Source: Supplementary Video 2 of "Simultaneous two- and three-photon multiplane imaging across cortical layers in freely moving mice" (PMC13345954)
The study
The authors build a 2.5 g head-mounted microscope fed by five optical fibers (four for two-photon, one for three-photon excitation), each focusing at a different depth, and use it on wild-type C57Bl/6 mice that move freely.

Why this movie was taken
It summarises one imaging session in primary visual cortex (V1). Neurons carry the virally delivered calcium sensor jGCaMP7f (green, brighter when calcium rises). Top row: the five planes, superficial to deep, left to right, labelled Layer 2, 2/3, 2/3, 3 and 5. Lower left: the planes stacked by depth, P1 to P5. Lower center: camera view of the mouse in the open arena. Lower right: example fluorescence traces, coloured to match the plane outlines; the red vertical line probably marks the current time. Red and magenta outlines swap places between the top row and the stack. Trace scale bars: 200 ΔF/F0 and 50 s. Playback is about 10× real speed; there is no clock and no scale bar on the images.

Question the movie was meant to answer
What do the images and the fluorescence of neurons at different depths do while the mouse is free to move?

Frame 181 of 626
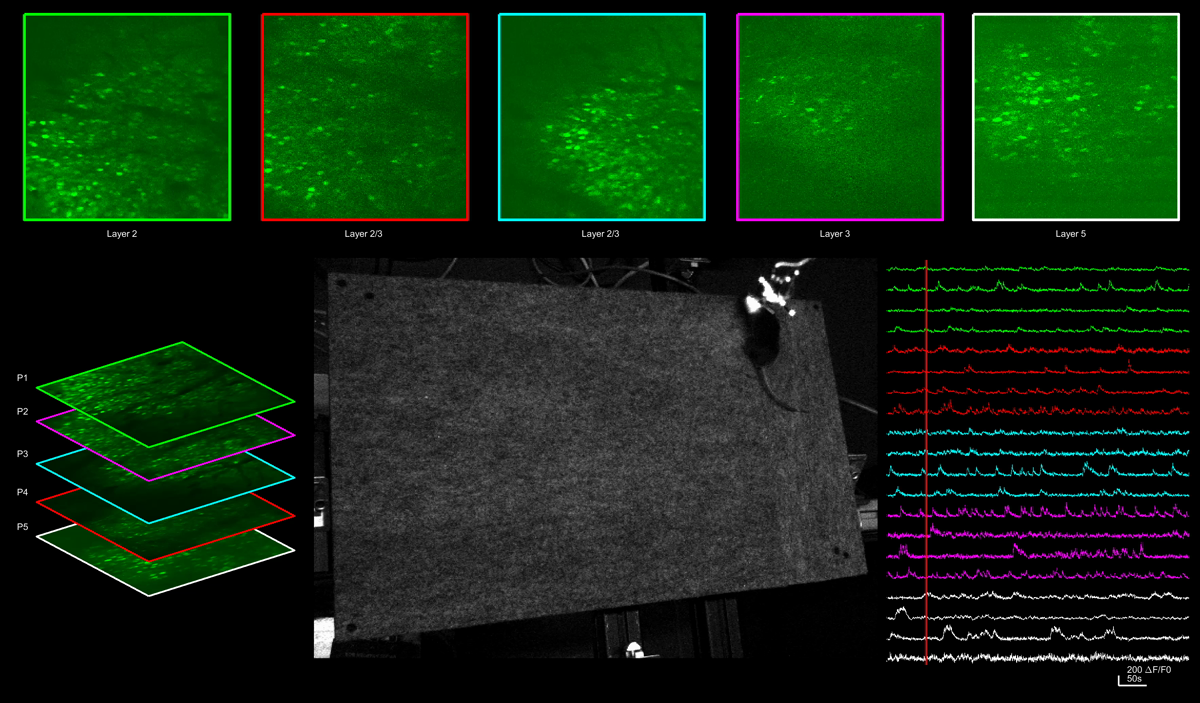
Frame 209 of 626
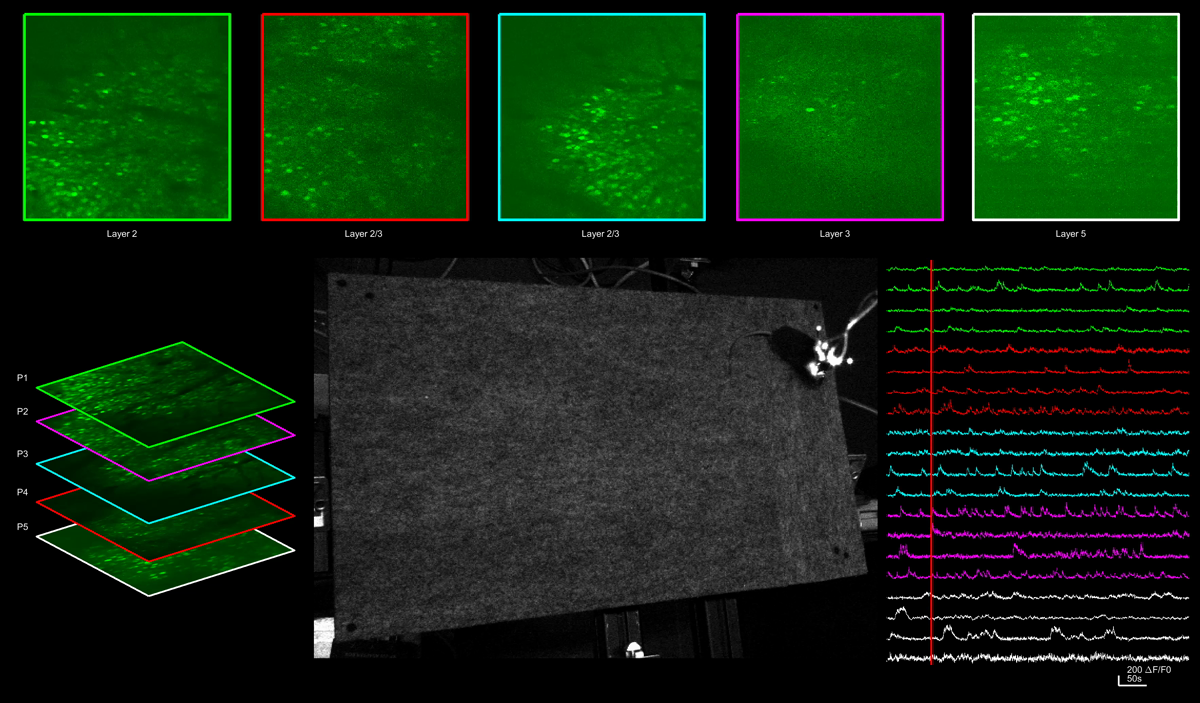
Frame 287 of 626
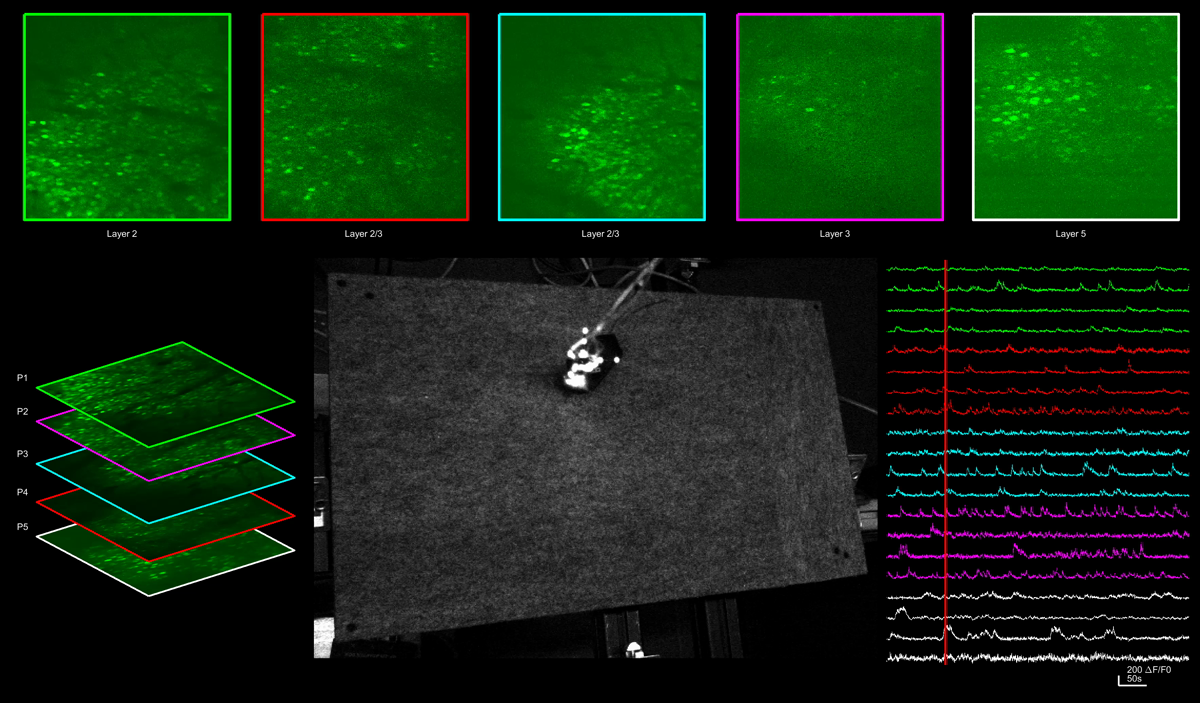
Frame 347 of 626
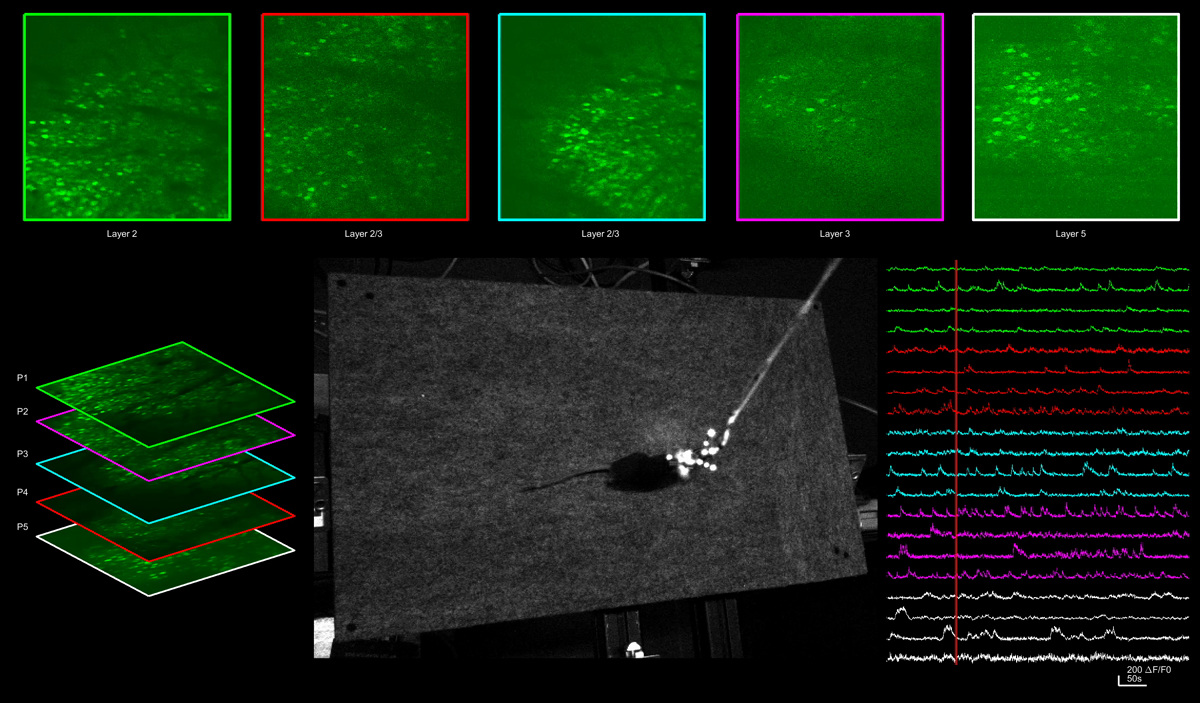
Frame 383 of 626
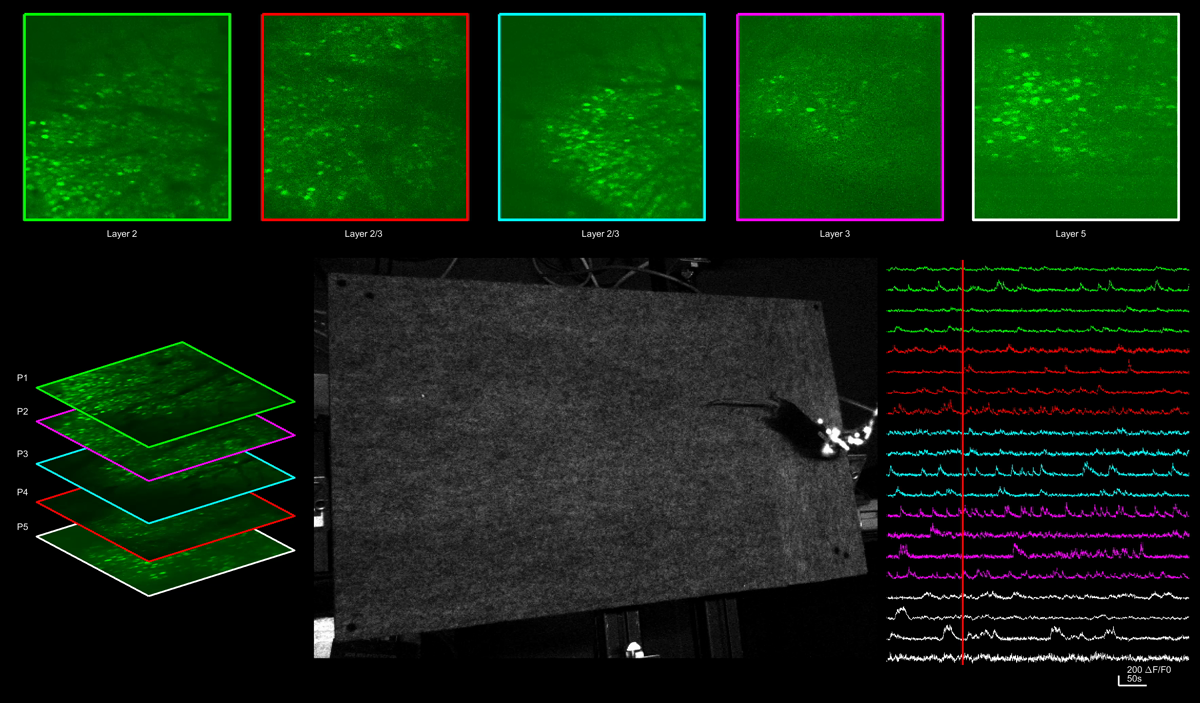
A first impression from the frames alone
One slow rise spans layers 2 to 5, starts before locomotion, and peaks last in layer 2. Mean soma contrast rises 12 to 19% in every plane and about two thirds of cells brighten. The layer 5 example cell rises within 3 to 4 s of the reversal, while layer 2 peaks much later as the mouse peels away. Most other changes in the movie are confined to single cells or one depth. The rise begins before running resumes, so running did not start it. A slow arousal or attention state reaching deep cells first is a guess. A small layer 5 optical shift at the reversal could explain part of the rise, but not easily the delayed layer 2 peak. This is one episode only.

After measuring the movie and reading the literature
Shared brightening at five depths, no proven order
Neurons at all five depths of mouse visual cortex brighten together once for about 18 seconds, but this one episode shows no reliable order between layers, and the movie's layer labels and time cursor disagree with the paper's own figure and with the images.

The tests that would settle a neural cause or a depth order (red marker, pupil, head sensors, many aligned visits) cannot be run on this movie.

What is seen: while the mouse turns back to the arena edge, pauses over it and walks off, somata in 5 of 5 planes brighten against their surroundings by 15-24%, about 420 of 619 cells in all. The five-plane mean reaches its maximum of the movie, and coincidence of independently shifted planes would rarely do this (p = 0.0003). Each plane alone is less remarkable: similar or larger rises fill 1-10% of its windows. About a third of cells dim, and a minority carry most of the increase, which suggests calcium activity more than brightness. Yet vessel contrast rises in two planes, and the layer 5 background steps up just before the rise, so an optical contribution is likely in part.

The depth order is not established. Half-rise intervals overlap, and layer 5 is strictly first in 1% of bootstraps. The panel labelled Layer 2 peaks latest in 70% of bootstraps, but has two humps and a peak interval of frames 297-341. Three shared rises give three orders; that panel is latest in 1 of 3. Against my reading, the frame-453 event does have both deep panels first, and weak whole-movie lags place deep before shallowest.

The movie itself also misleads. Turned by 90 degrees, its panels match Fig. 2a by eye: 'Layer 2' is the 260 um plane and the third panel the 180 um plane. I trust the figure because it states depths; that is inference. And the cursor leads the images: 15 of 18 traces want an earlier reading, by about 6 s at this episode. The layer 5 example cell rises at frame 277 by cursor but 293 in the images. Whether the camera follows images or traces is unknown.

'Before locomotion' holds only for the later run. The mouse moves at frames 281-291 as the rise begins, and is still only at 299-319. Speed itself predicts the signal poorly.

Best reading: a shared, slow population fluctuation across layers. Fig. 2b already plots cross-plane bands, one near the corrected time, without comment. The nearest paper, PMC5383702, reports movement-related V1 population transients in freely moving mice; PMC11281783 finds layer 2/3 before layer 5 at locomotion onset. Nothing firmly new is left. The useful by-product is a caution against using this movie's panel order or cursor for laminar timing.

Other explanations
1. Slow arousal or attention wave reaching deep cells first. For: in the frame-453 event both deep panels peak first, and weak whole-movie lags put deep before the shallowest plane. Against: in this episode white is strictly first in 1% of bootstraps, half-rise intervals overlap, order is different in all 3 events, and the cursor leads the images. No pupil data. About 0.07.

2. Axial shift or brightness change as the mouse leans over the edge. For: vessel contrast, white background step, persistent cell pattern between humps in white (r = 0.48) and weaker in cyan and green (0.31, 0.26), neighbours changing together in magenta (0.30). Against: cell-specific mixed-sign change, no obvious drop in image correlation. About 0.2 as main cause; partial contribution likely, above all in white.

3. Residual crosstalk between time-multiplexed channels. For: the paper describes and removes crosstalk; magenta-white correlation is 0.77, 0.58 detrended. Against: different image content. About 0.06.

4. Rise precedes locomotion. True only of the later run, about 10 s after onset. The mouse is already turning and walking at 281-291. If the camera follows the trace clock, onset moves about 20 frames earlier, also a period with movement.

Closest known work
PMC5383702 (opened), the nearest: layer 5 population calcium in V1 of freely moving mice by fibre; transients precede movement by about 50 ms, persist through it, correlate with head movement. Same: population rise around movement. Differs: one depth, no single cells. Left as new here: only that five depths are seen at once, which the source paper already shows.

PMC11281783 (opened): head-fixed; locomotion onset raises V1 activity, layer 2/3 before cholinergic axons, layer 5 after. Same: cross-layer timing. Differs: many onsets, and the opposite order to the one proposed.

PMC10089923 (opened): same group; layers 4 and 6 in freely moving V1, imaged sequentially.

PMC9616738 (not opened, abstract): posture and behaviour coupled to visual thalamus activity.

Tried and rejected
First registration script failed, rewritten. Speed cross-correlation gave no clear driver. Vessel contrast as optical control is uninformative in magenta and white (s.d. 0.55 and 1.0) and ambiguous in cyan and green. Pixel correlation with Fig. 2a was impossible because the figure is not in the sandbox; the match is visual. A consistent peak order over 3 shared rises was sought and not found, though one of them is deep-first. Not tested: shuffle test of whole-movie lags; chance level of the fraction of cells rising. Positive check: cells in the movie reproduce the authors' plotted traces at r up to 0.91 once the clock is corrected.

